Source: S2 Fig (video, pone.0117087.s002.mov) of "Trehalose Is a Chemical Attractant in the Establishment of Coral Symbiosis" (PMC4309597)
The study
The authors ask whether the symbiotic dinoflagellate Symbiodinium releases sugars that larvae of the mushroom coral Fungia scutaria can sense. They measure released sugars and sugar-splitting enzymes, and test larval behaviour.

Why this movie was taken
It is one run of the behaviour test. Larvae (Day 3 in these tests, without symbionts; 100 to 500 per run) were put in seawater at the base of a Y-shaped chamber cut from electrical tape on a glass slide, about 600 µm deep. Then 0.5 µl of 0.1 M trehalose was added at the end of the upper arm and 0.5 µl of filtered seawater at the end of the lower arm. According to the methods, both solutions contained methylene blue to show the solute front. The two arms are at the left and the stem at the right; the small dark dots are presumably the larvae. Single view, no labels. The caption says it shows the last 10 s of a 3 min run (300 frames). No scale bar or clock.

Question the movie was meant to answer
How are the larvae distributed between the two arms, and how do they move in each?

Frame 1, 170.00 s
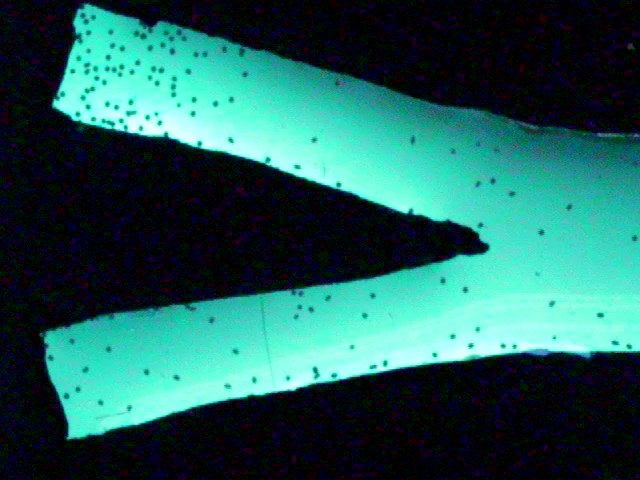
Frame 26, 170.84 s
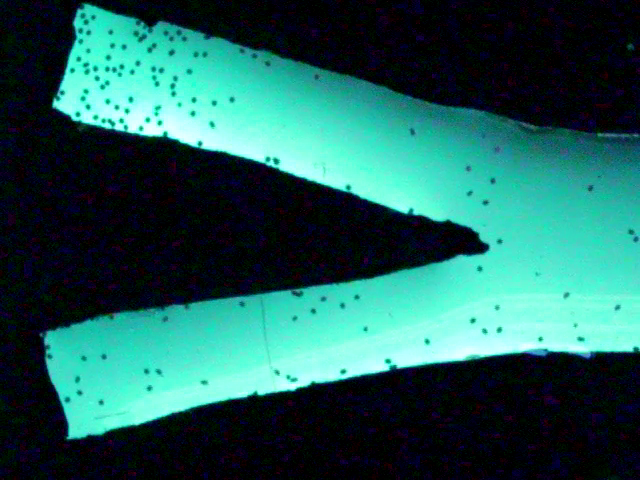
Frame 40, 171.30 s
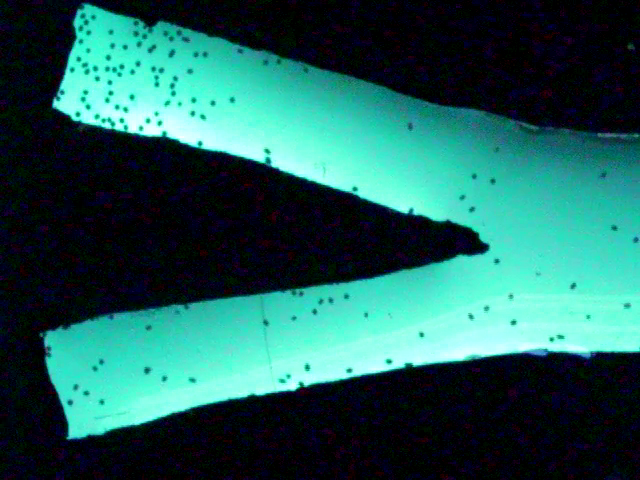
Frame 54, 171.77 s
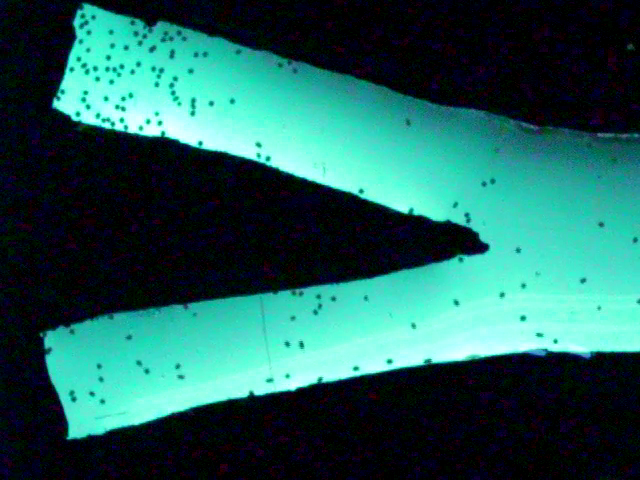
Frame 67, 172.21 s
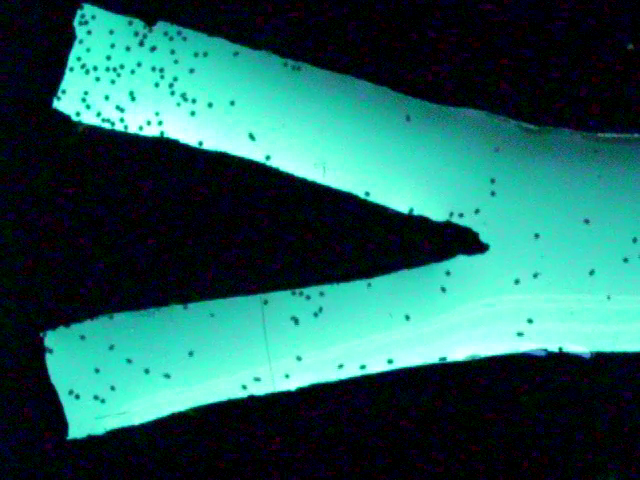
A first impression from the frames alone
A seawater larva is seen to stop and then stays stopped for about 8 s, beginning at a close encounter. Frames: one larva glides steadily for about 1.7 s, roughly four to five body lengths. It comes alongside a second larva near 171.7 s and halts. The second moves away within about a second, but the first stays within a body length of the same spot until 180.00 s. Other larvae pass within about one body length near 178.1 s without rousing it. Inference: long arrest with a visible onset happens without added sugar, and its onset coincides with a near contact. The notes called seawater encounters non-arresting and used observed stops in the trehalose tip as direct support for sugar-driven retention. Stopping may be a normal transition that trehalose makes more likely or harder to reverse. One animal cannot show that contact was the trigger.

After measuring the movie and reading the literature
Unsugared coral larvae also stop and stay put
One coral larva in the plain-seawater arm stops as it touches another larva and stays put for the last 8 seconds, but only 2 of 14 checked stops in seawater came at such a close meeting, no more than chance would give, so touch is not shown to be the cause.

What counts against the lead comes first. The test that a contact trigger needs is whether stops happen near neighbours more often than position alone gives. In seawater they do not: 2 of 14 eye-checked halts (13 tracked larvae, two runs) came within 7 px of a neighbour, where 2.9 are expected for moving larvae at the same sites. In one of those two the larva was already slowing before the other arrived. None of the 10 halts in the seawater-only run was at contact.

What is seen. The reader's description holds for the one animal. Larva A swims about four body lengths in 1.7 s, still speeding up to 21.7 px/s when the second larva is 11 px away, and is below 5 px/s within a third of a second, at a gap under 5 px. Close crops show two separate bodies throughout, so the resting larva is the one that swam in. It then drifts less than a body length for 8.1 s, to the end of the film, and one later close pass at 6.3 px leaves it there.

What it supports. Rest does not need added sugar in these two runs. In the seawater-only run larvae halt in open water far from neighbours, and one rests for the whole clip. Rest takes 4-6% of larva-frames in its shafts and 23-42% in its closed ends; in the trehalose run it takes 25% in the seawater tip and 84% in the sugar tip. That fits the authors' main contrast. It is one run each, and sugar is mixed with crowding.

What stays open. 4 of 97 contacts were followed by a stop against 10 of 640 isolated windows, p = 0.10, so a moderate contact effect is not excluded. A's rest is also longer than the other 13 checked halts (0.7-4.3 s). For A alone, touch may have mattered. Whether its cilia stopped, or it hovered end-on or settled, cannot be told at 6 px per larva, and earlier contact with trehalose cannot be ruled out.

The paper and the field. The paper says that controls 'swam constantly', which is too strong for its own control video; Fig 2 shows arm counts only, and Figs 1 and 3 show no behaviour. The nearest paper opened describes stationary modes and pauses in undosed Nematostella planulae. What is left as new is small: the same kind of rest in day-3 Fungia larvae. Scoring halts over full three-minute runs at several densities would settle the contact question.

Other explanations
(1) Contact triggered A's own halt (about 35% for this one animal; under 15% as a general rule). For: A was at top speed until about 11 px from B and stopped by 5 px. Against: 15-22% of moving larvae near that site are within 7-9 px of a neighbour anyway; 93 of 97 contacts did not end in a stop; some halts without contact are as abrupt (1-22 frames). One event cannot decide. (2) A still swims, but end-on against glass, or has rounded up on the bottom (about 35%; compatible with either account). For: median aspect falls from 1.35 to 1.22; the paper describes rounding and settling in sugar. Against: bodies of 6 px are barely resolved, and A stays slightly elongated. Not testable in one top view. (3) A had met trehalose earlier, or some reached the seawater arm (about 15%). For: three minutes of free swimming and pipetting flow. Against as a general account: S1 had no sugar, yet larvae halt there. Not testable for A. (4) Tracking swap or wrong animal (<3%): excluded by; the same kind of check caught a real swap elsewhere (main track 146). (5) Sticking to mucus or glass: not testable.

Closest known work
Nearest: PMC13499137 (passages opened): Nematostella planulae in ordinary medium switch between stationary and swimming modes; pauses are 19-63% by planula age, and 80-89% of larvae move at 72-96 h. Same: rest without a food cue in a cnidarian planula. Differs: species, and no larva-larva contact analysis in the passages read; it mentions raised activity after mechanical stimulation and that stimuli can also cause cessation. Left as new: only that such rests also occur in day-3 Fungia larvae in these two runs. PMC4309597 (source, passages and Figs 1-3 opened): same movies; says controls swam constantly. PMC13245902 (passages opened): Acropora millepora stops cilia and rounds up on dimming; notes that high density makes collisions likelier. PMC7572417 (passages opened): Acropora tenuis slows after a light step-down. PMC5531833 (abstract only): spontaneous ciliary arrests in Platynereis larvae.

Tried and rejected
Site-matched contact test: came out against a contact trigger (2 of 14 v 2.9 expected, P = 0.82). Contact v isolated windows: points the other way but weakly (p = 0.10 pooled, 0.13 lower arm; windows overlap). Identity swap for A: rejected. Automatic stops in the main movie: track 146 was a swap with a resting larva, so automatic stops in the sugar tip were not used. Contact test inside the sugar tip: useless, 87% of moving windows there already have a neighbour within 9 px. Contact waking resters: resting larva S was passed five times at 2-5 px without leaving. Scratches and dust: removing weak detections changed tip rest fractions by 0-3 points, main lower shaft 28 to 23%, main stem 23 to 12%. A possible longer rest in S1 with onset near frame 47 (track 128) was not counted as a match: it wanders 10.8 px and meets others in a corner. Rest durations in a check were wrongly coded; a check replaces them.

